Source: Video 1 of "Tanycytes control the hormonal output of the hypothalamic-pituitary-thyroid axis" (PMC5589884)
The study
Tanycytes are glial cells lining the third ventricle of the hypothalamus, with long processes into the tissue; some lie in the median eminence (ME), others in the ventricle side wall. The authors test whether they respond to thyrotropin-releasing hormone (TRH), using acute mouse brain slices.

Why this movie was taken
It records a slice given taltirelin (33 µM), a TRH receptor agonist, in the bath. The printed label, "20 min before perfusion with midazolam", marks it as the recording before that TRH receptor antagonist is added. The C57Bl/6 mouse received a viral vector for the calcium sensor GCamP6s in the lateral ventricle 2 weeks earlier. Fluorescence appears as a heat map (blue low, green and warmer colours higher); brighter means more calcium. Single panel. The methods give a 15 s stimulus starting 1 min into a recording. Stated real time is 5 min at 1 picture per second, but the file has about 75 frames, so the frame interval is uncertain. No clock or scale bar is visible; no structures are labelled.

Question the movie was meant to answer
Does calcium change in the slice when taltirelin is applied, and if so, when and where?

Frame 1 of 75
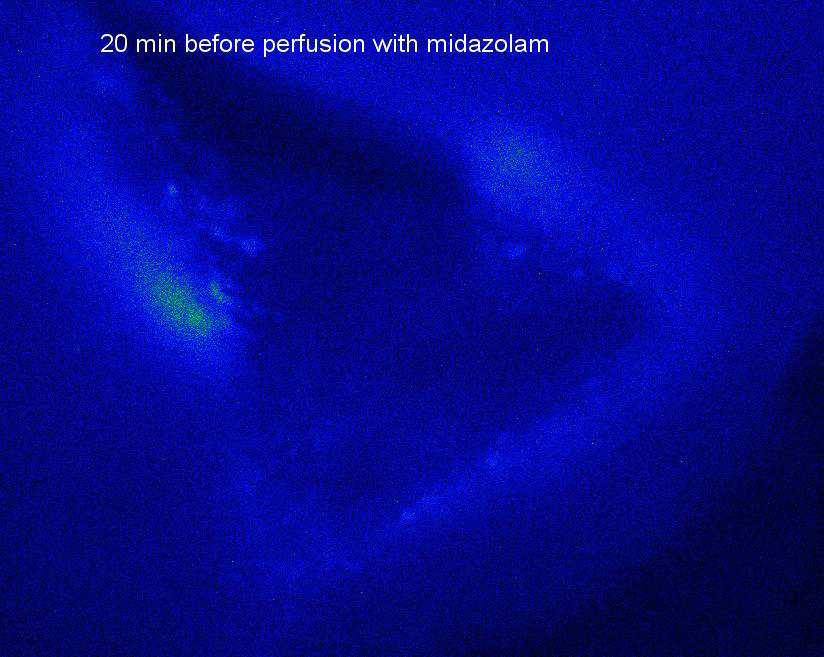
The tissue is a living slice through the ventral hypothalamus, where tanycytes line the third ventricle, probably the dark cavity here. Their cell bodies face the cerebrospinal fluid, and each sends a long process into the tissue; in the median eminence these processes end near the portal capillaries, where TRH neurons release the hormone that drives pituitary TSH secretion. Tanycytes are therefore well placed to sense TRH and perhaps regulate its release. In other cells, TRH receptors couple mainly through Gq to phospholipase C, and IP3 then releases calcium from the endoplasmic reticulum. Taltirelin will test whether such a response exists here, with GCaMP6s reporting it.

By the stated protocol the drug has not yet arrived, so this is the resting state. Sensor signal is low along most of the lining, including the thin band along the cavity's lower border, probably the median eminence floor given the dark slice edge beyond it. Two patches on the opposing side walls are brighter, one clearly more so. Because the vector came through the ventricle, these patches may hold more sensor-expressing cells rather than more calcium; one frame cannot separate the two. Diffuse glow around them probably includes processes and out-of-focus cells, so only a rise from this baseline will be informative.

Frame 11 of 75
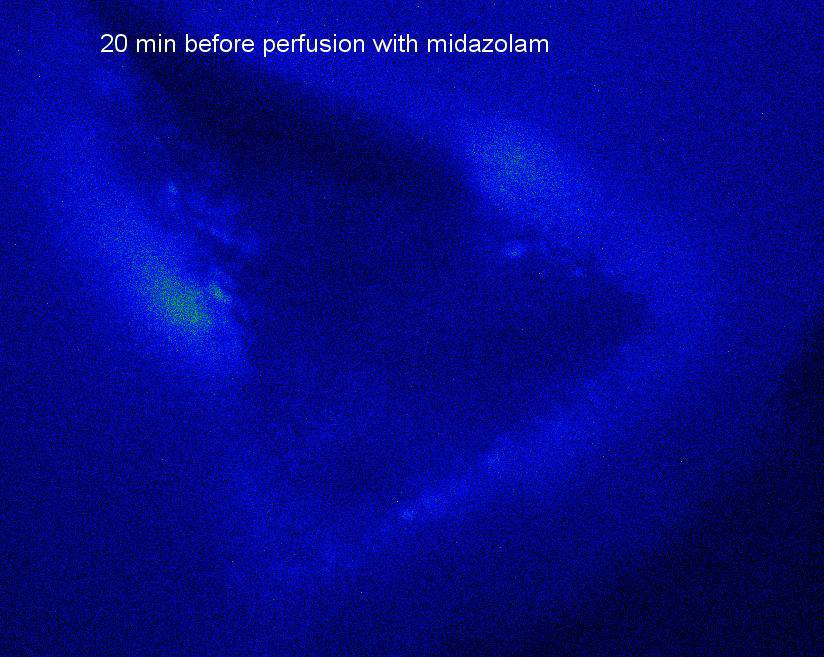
The slice remains at rest, with no coordinated calcium rise along the ventricle lining. The side-wall patches hold roughly their starting brightness and the probable median eminence floor stays dim, so there is no sign yet of a tissue-wide TRH receptor response. If the 75 frames span the full 5 min, taltirelin would arrive around frame 15, just after this interval.

A few small bodies at the ventricular edge do flicker. Two neighbours beside the brighter patch brighten by frame 3 and largely fade by frame 6, when another body nearby is briefly brighter; a spot on the opposite wall also appears around frames 3 to 4. These may be spontaneous calcium transients, perhaps from store release in single cells, since their neighbours do not follow. However, some edge bodies also shift or disappear and return, so loose cells moving through focus could produce the same flashes. Either way, this activity is local and not drug-evoked if the stated timing holds.

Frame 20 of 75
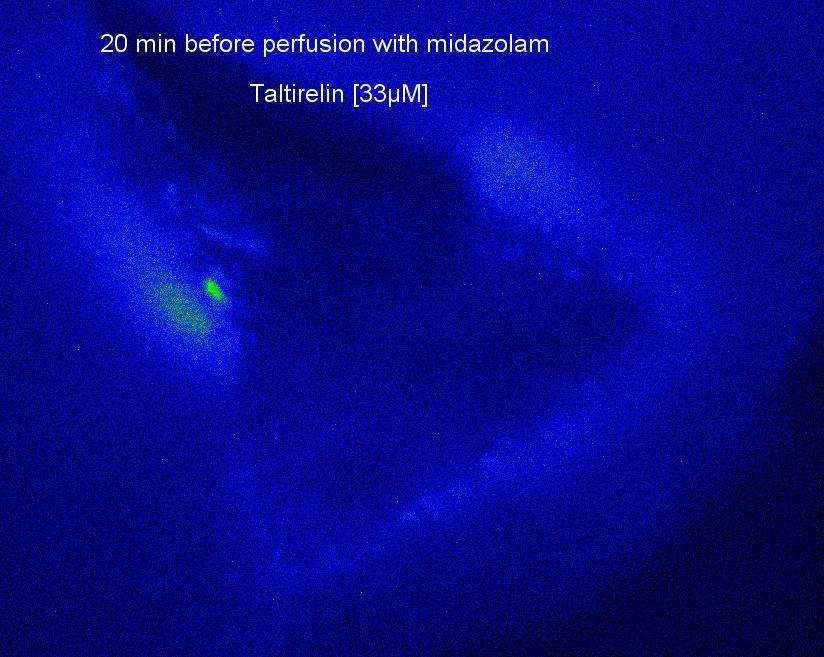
The tissue has now been in the labelled taltirelin period for five frames, but the ventricle lining shows no coordinated calcium rise yet. The drug label appears at frame 16 and is still shown at frame 20, which fits the stated 1 min start if the 75 frames span 5 min. The side-wall patches and probable median eminence floor stay near baseline. Bath exchange and diffusion into the slice, followed by receptor-driven IP3 production, could all delay a response.

The strongest activity is in one small cell at the ventricular edge beside the brighter patch. It brightens by frame 14, before the label, dims by frames 17 to 19, then flares again at frame 20. Because the first peak precedes the drug, the second cannot be credited to taltirelin; repeated spontaneous store release is plausible. The cell stays nearly in place, which favours calcium over drift, although a small focus change remains possible. A faint body briefly visible within the cavity at frame 15 suggests that some loose material does move.

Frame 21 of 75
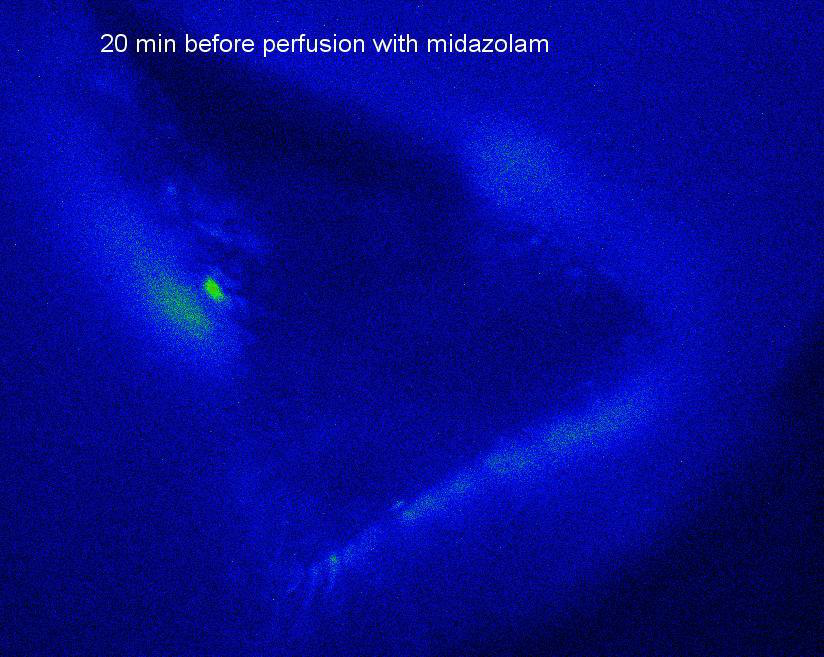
The probable median eminence floor now responds: calcium appears to rise in many tanycytes along the lining within one frame interval, about 4 s if the file spans 5 min. The formerly dim band brightens along most of its length. At one end, a small bright body and several fine, curved fibres running away from the ventricle become visible, as expected for tanycyte cell bodies and their processes.

The rise appears as the drug label ends, a few frames after it first appeared, which fits a delay for bath exchange, diffusion and then probable Gq–IP3 store release. No travelling front is resolved, so the cells may each be sensing taltirelin, with gap-junction spread also possible.

Both side-wall patches stay near baseline, making a whole-field focus shift unlikely, although local tissue movement could contribute. The flickering edge cell remains bright, but its earlier peak still argues against a drug effect there. Persistence of the floor signal will test this reading.

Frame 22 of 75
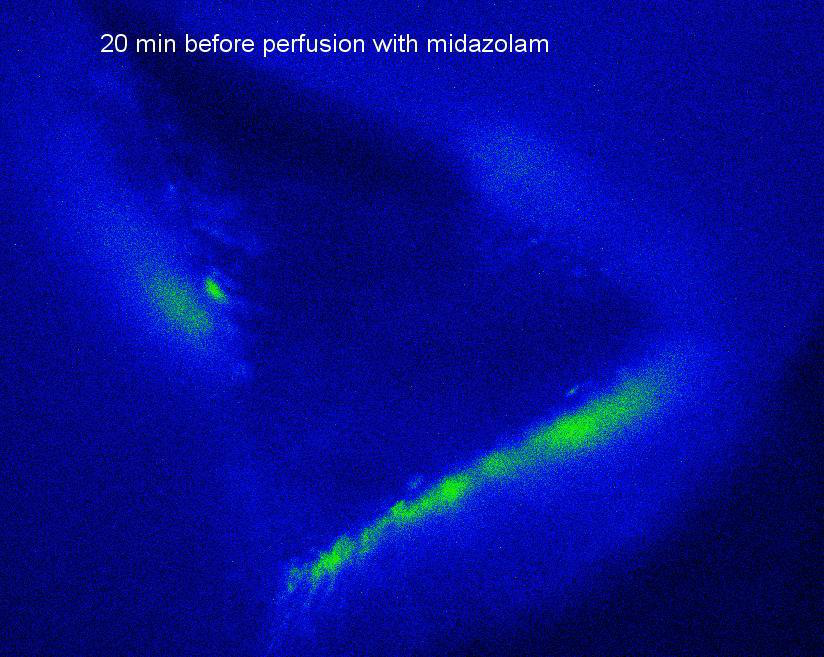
The calcium rise in the probable median eminence tanycytes is now steepening rather than fading, which supports a real response over noise. Within one more frame the dim floor lining becomes the brightest tissue in the slice, lighting almost end to end while staying in place. The rise includes the fibre-bearing end, where cell bodies and the bases of their processes now stand out. Such a near-synchronous surge would fit Gq–IP3 store release, perhaps amplified by calcium-induced release at IP3 receptors, though transmitters from drug-activated neighbours could also contribute. GCaMP6s responds cooperatively, so brightness may exaggerate the calcium step.

The brighter clusters along the lining may be cells with more receptor or simply more sensor. A weaker glow beneath them could be processes or scattered light. The side-wall patches remain near baseline despite visible sensor signal, so the response is regional so far. Small bodies appearing just inside the cavity could be responding cells or loose material.

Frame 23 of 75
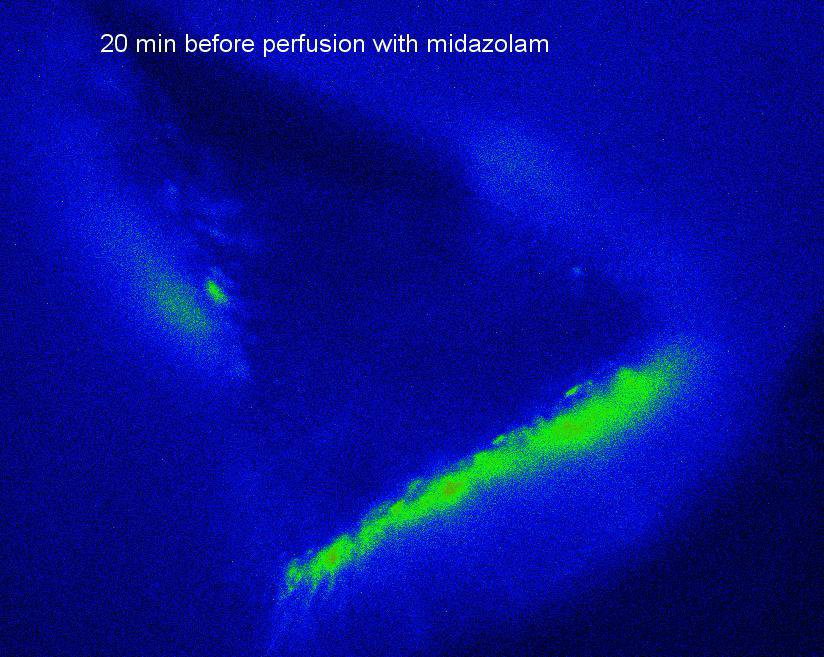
The median eminence tanycytes are still raising their calcium, and more of the lining has joined in. The clusters that led in the previous frame are now the brightest points, while the dimmer stretches between them have filled in to a nearly continuous band. The response also strengthens toward the corner where the floor meets the side wall, where a new bright focus appears at the ventricular edge. Late recruitment there could reflect slower drug arrival, fewer receptors or cell-to-cell spread by gap junctions or released ATP; the frame interval is too coarse to separate these.

Small bodies on the cavity side of the lining brighten while holding position, which now favours responding cells, or protrusions of them, over loose material. The glow beneath the band also strengthens, perhaps from calcium in the processes, although scattered light would look similar. The side-wall patches do not rise, so the response remains regional and is probably still driven by IP3 store release.

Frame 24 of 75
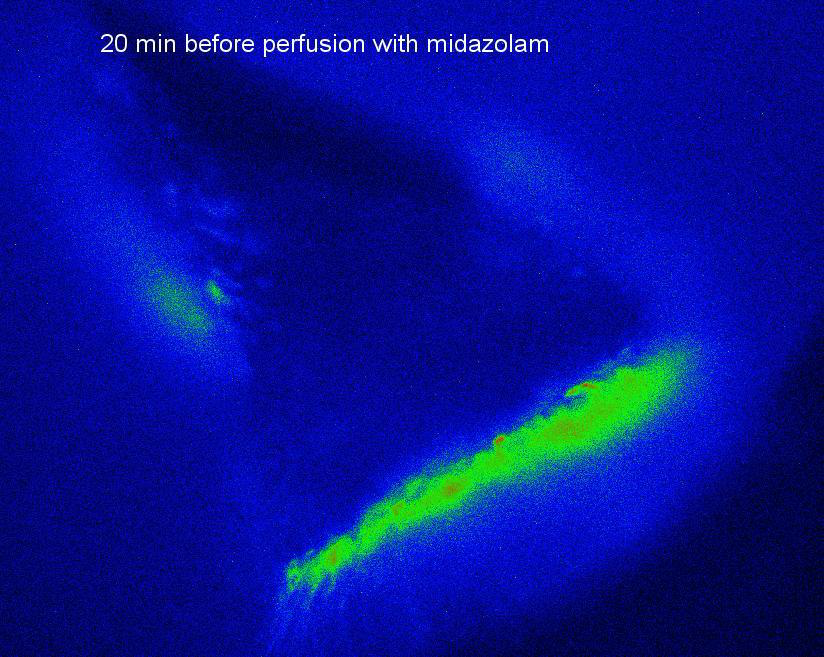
The median eminence tanycytes are still gaining calcium, but the rise is now uneven. The leading clusters in the middle stretch and at the fibre-bearing end barely brighten further, perhaps because store release there is nearing balance with calcium pumping, or because GCaMP6s is approaching saturation. The leading cluster in the broad segment toward the side-wall corner keeps climbing, and the stretches between clusters catch up.

The response is also moving toward the ventricle. The cavity-side margin of the band lights up after the deeper row that led, widening the responding layer on that side more than on the tissue side. Later drug action, cell-to-cell signalling or calcium reaching the apical ends of the same cells could each explain this; slight bulging of the lining is possible too.

The steepest gain is in the small bodies on that margin, which become the brightest points in the slice. One now appears joined to the lining by a short bright stalk and another by a curved arm, suggesting apical protrusions of tanycytes, although cells resting on the surface remain possible.

At the far end the fibres brighten slightly, so calcium has probably risen in the processes too. The flickering side-wall cell dims and the patches change little, keeping the strong response regional.

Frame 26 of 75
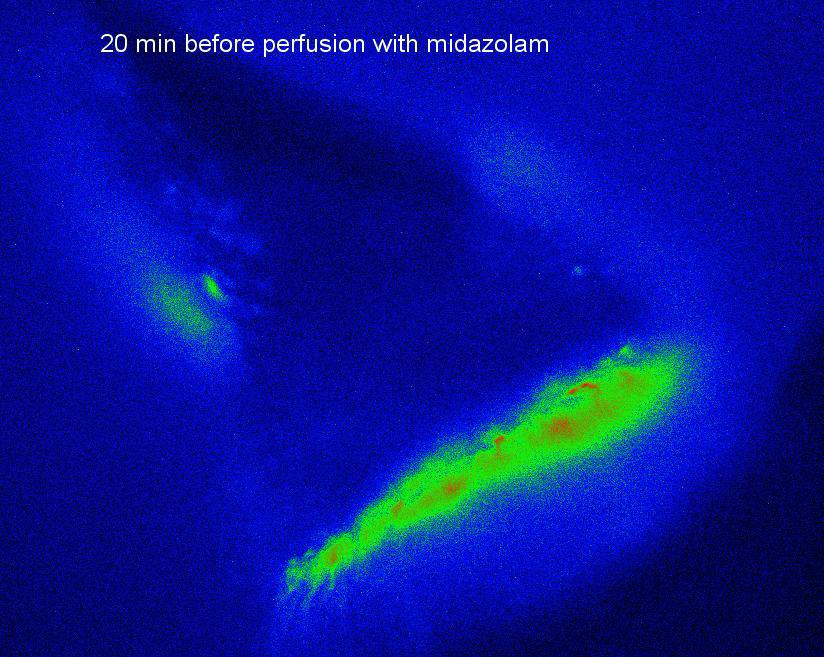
The median eminence tanycytes are close to their calcium peak after the drug label has ended. The clusters still brighten, but by far smaller steps than during the upstroke, so release and entry now only slightly exceed removal, or GCaMP6s is nearing saturation. Residual taltirelin in the slice could keep IP3 production going, with store-operated entry a possible later contributor. The fibre-bearing end has levelled off first.

The clearest change is on the ventricle-facing side. The responding layer keeps extending toward the cavity while its tissue-side margin moves little, and this apical strip reaches half its rise about two to three frames (roughly 8 to 12 s) after the deeper row. Scattered light would rise together with its source, so the lag favours late recruitment of apical parts or of more superficial cells, although slight bulging of the lining could contribute. The curved arm and stalk continue to brighten and the arm's outer segment joins in, supporting apical protrusions of tanycytes. Another small body near the corner also appears.

The side-wall patches remain near baseline. The flickering cell beside one flares again, consistent with its pre-drug activity.

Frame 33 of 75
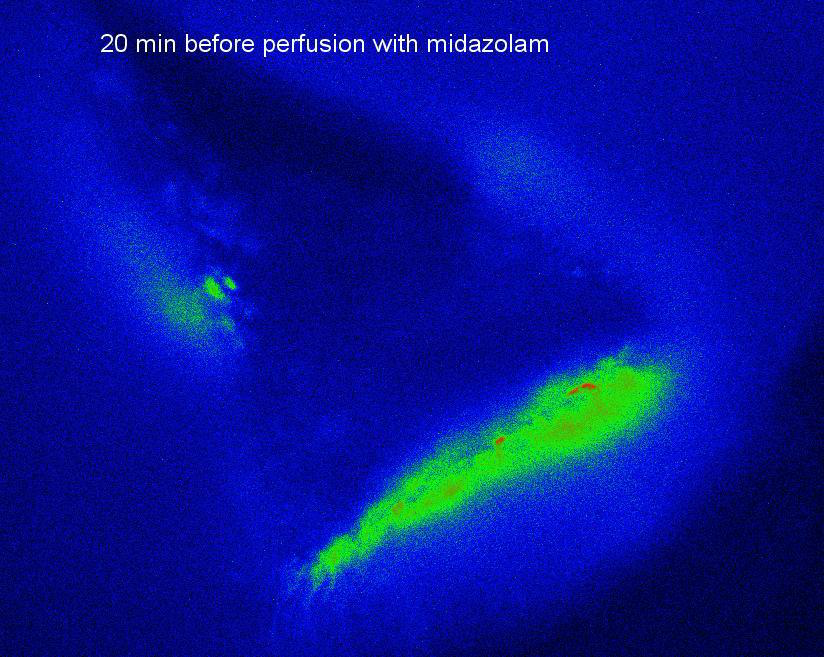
The median eminence tanycytes have passed their calcium peak and are starting to recover. The middle stretch and the broad segment near the side-wall corner hold a plateau through about frames 27 to 31, then dim gradually. This decline is much slower than the rise, and if frames are about 4 s apart it is too slow to be GCaMP6s decay alone. Pumping into the endoplasmic reticulum and out of the cell probably now slightly exceeds release, with residual taltirelin or calcium entry prolonging the signal.

Recovery starts at both ends of the responding floor. The fibre-bearing end, which levelled off first, fades most, and its outermost cell bodies have lost about half their rise by frame 33. The opposite extreme, where the floor meets the side wall, also fades early. Cells at these margins may have received less drug or carry fewer receptors. On the cavity side the stalked body declines with the lining, while the curved arm stays close to its peak, so slower local clearance is possible there.

The side-wall patches do not fall, which argues against general bleaching. Beside the brighter one, several small edge cells flare at different times, so their activity still looks local and uncoordinated.

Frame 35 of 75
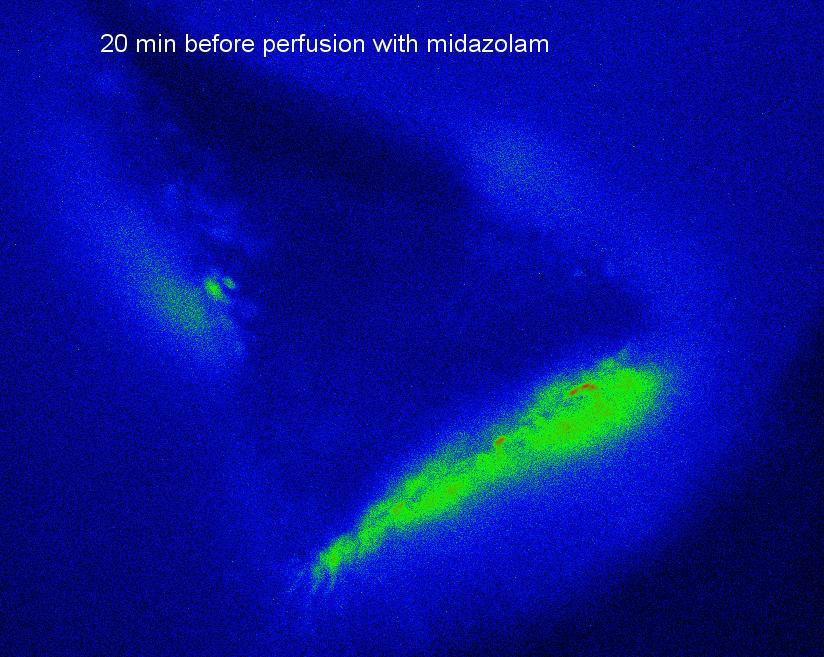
The median eminence tanycytes keep clearing calcium, and recovery now extends through the lining. The clusters in the broad segment near the side-wall corner, which held their peak longest, dim steadily across all three frames, as do those in the middle stretch. The band also narrows as its margins lose signal, so deeper cells or processes may be recovering too, although less scattered light would look the same. Much of the lining still sits far above rest, so removal, probably by calcium pumps, exceeds release or entry only modestly.

The curved arm and stalked body remain the brightest structures only because they peaked higher: both now fade, the stalk at about the pace of the lining and the arm slightly later.

Beside the brighter side-wall patch, two neighbouring edge cells and a fainter one below them dim together by frame 35. That suggests some shared timing or a small focus change, which tempers my earlier description of them as uncoordinated.

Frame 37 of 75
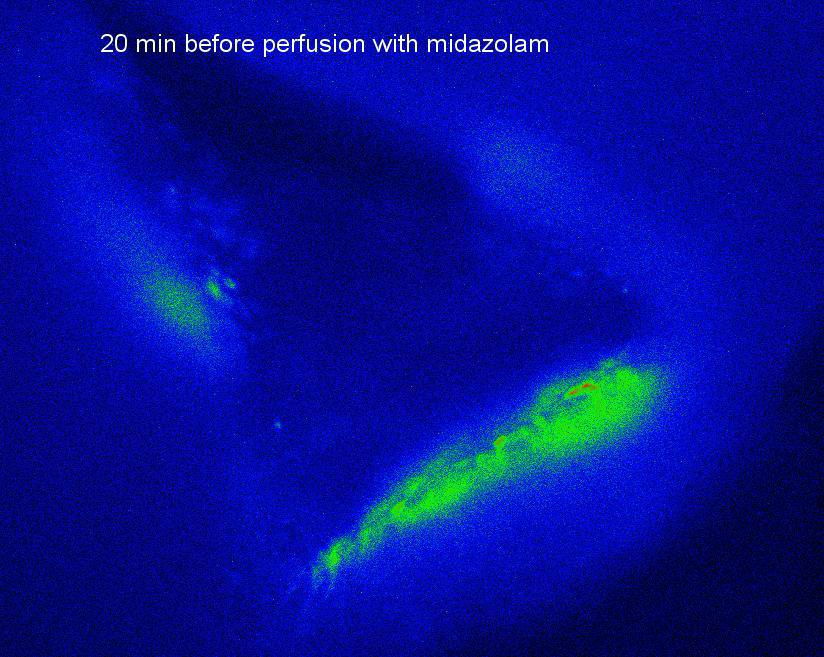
The median eminence tanycytes continue to lose calcium, and the apical structures now part ways. The stalked body dims in step with the middle stretch, while the curved arm fades only a little. The stalk is therefore not holding calcium longer than the lining beneath it, as expected if it is part of the same tanycytes, whereas the arm may clear more slowly.

In the broad segment near the side-wall corner, the brightest clusters sink toward the level of their neighbours, and the middle stretch and fibre-bearing end also dim. As the diffuse signal drops, darker gaps open between bright cells, so recovery probably differs from cell to cell, or some cells carry less sensor.

The brighter side-wall patch does not fall with the floor, again arguing against bleaching. Its edge cells dim further at frame 36, but tiny spots also appear elsewhere along the cavity edge at frame 37, so a slight focus change or loose material may contribute there.

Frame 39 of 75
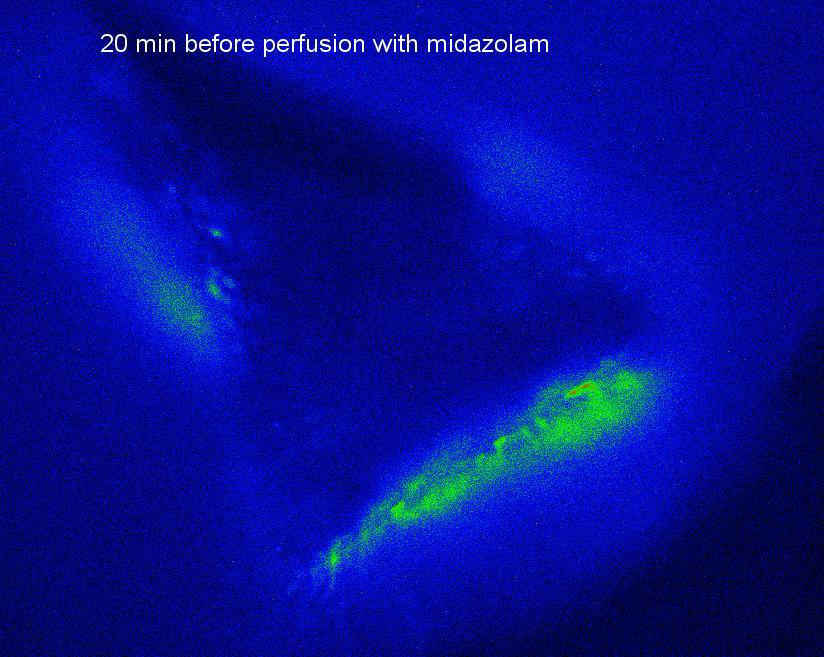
The median eminence tanycytes keep clearing calcium, while the side wall may be starting a change of its own. Along the floor, signal falls with each frame: the middle stretch and the broad segment near the side-wall corner thin into separate bright cells, and the stalked body drops to about its neighbours' level. The curved arm fades least, so dense sensor or slower local clearance remains possible there.

Beside the brighter side-wall patch, the glow extends farther along the wall, away from the median eminence, by frame 39, while its original core does not brighten. Calcium may be rising in neighbouring wall tanycytes, perhaps out of focus, which would qualify my description of the patch as steady. Starting so long after the floor, this could be a late taltirelin effect, cell-to-cell signalling or spontaneous activity; one frame cannot decide.

A small edge cell beside this wall also flares at frame 38 and partly fades by 39, resembling the pre-drug transients.

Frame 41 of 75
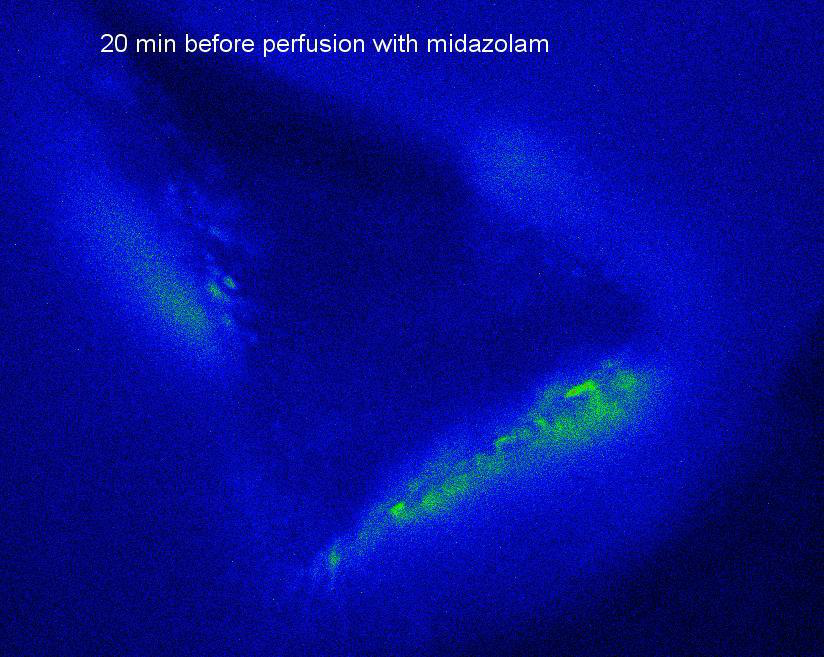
The median eminence tanycytes are clearing calcium along the whole floor, and the curved arm near the side-wall corner now clearly joins in. It dims at both steps while staying the brightest structure, and it has lost a smaller share of its peak than most of the lining. A brighter starting level alone would not produce that lag, so slower local clearance, or heavy buffering by abundant GCaMP6s, is likelier in the arm. The tissue between bright cells fades most evenly, leaving a few compact bodies, including one toward the fibre-bearing end that also dims more slowly than its neighbours. Cells therefore probably differ in pump capacity, residual IP3 or sensor load, and the floor is still well above rest.

The side-wall glow does not spread further or brighten, and its core dims slightly. My suggestion of a late wall response therefore loses support; a small fluctuation is likelier. At the wall's edge, the cell that flared at frame 38 fades while a neighbour brightens by frame 40 and a small body below it by frame 41. That staggered timing again fits local spontaneous activity, although slight focus changes remain possible.

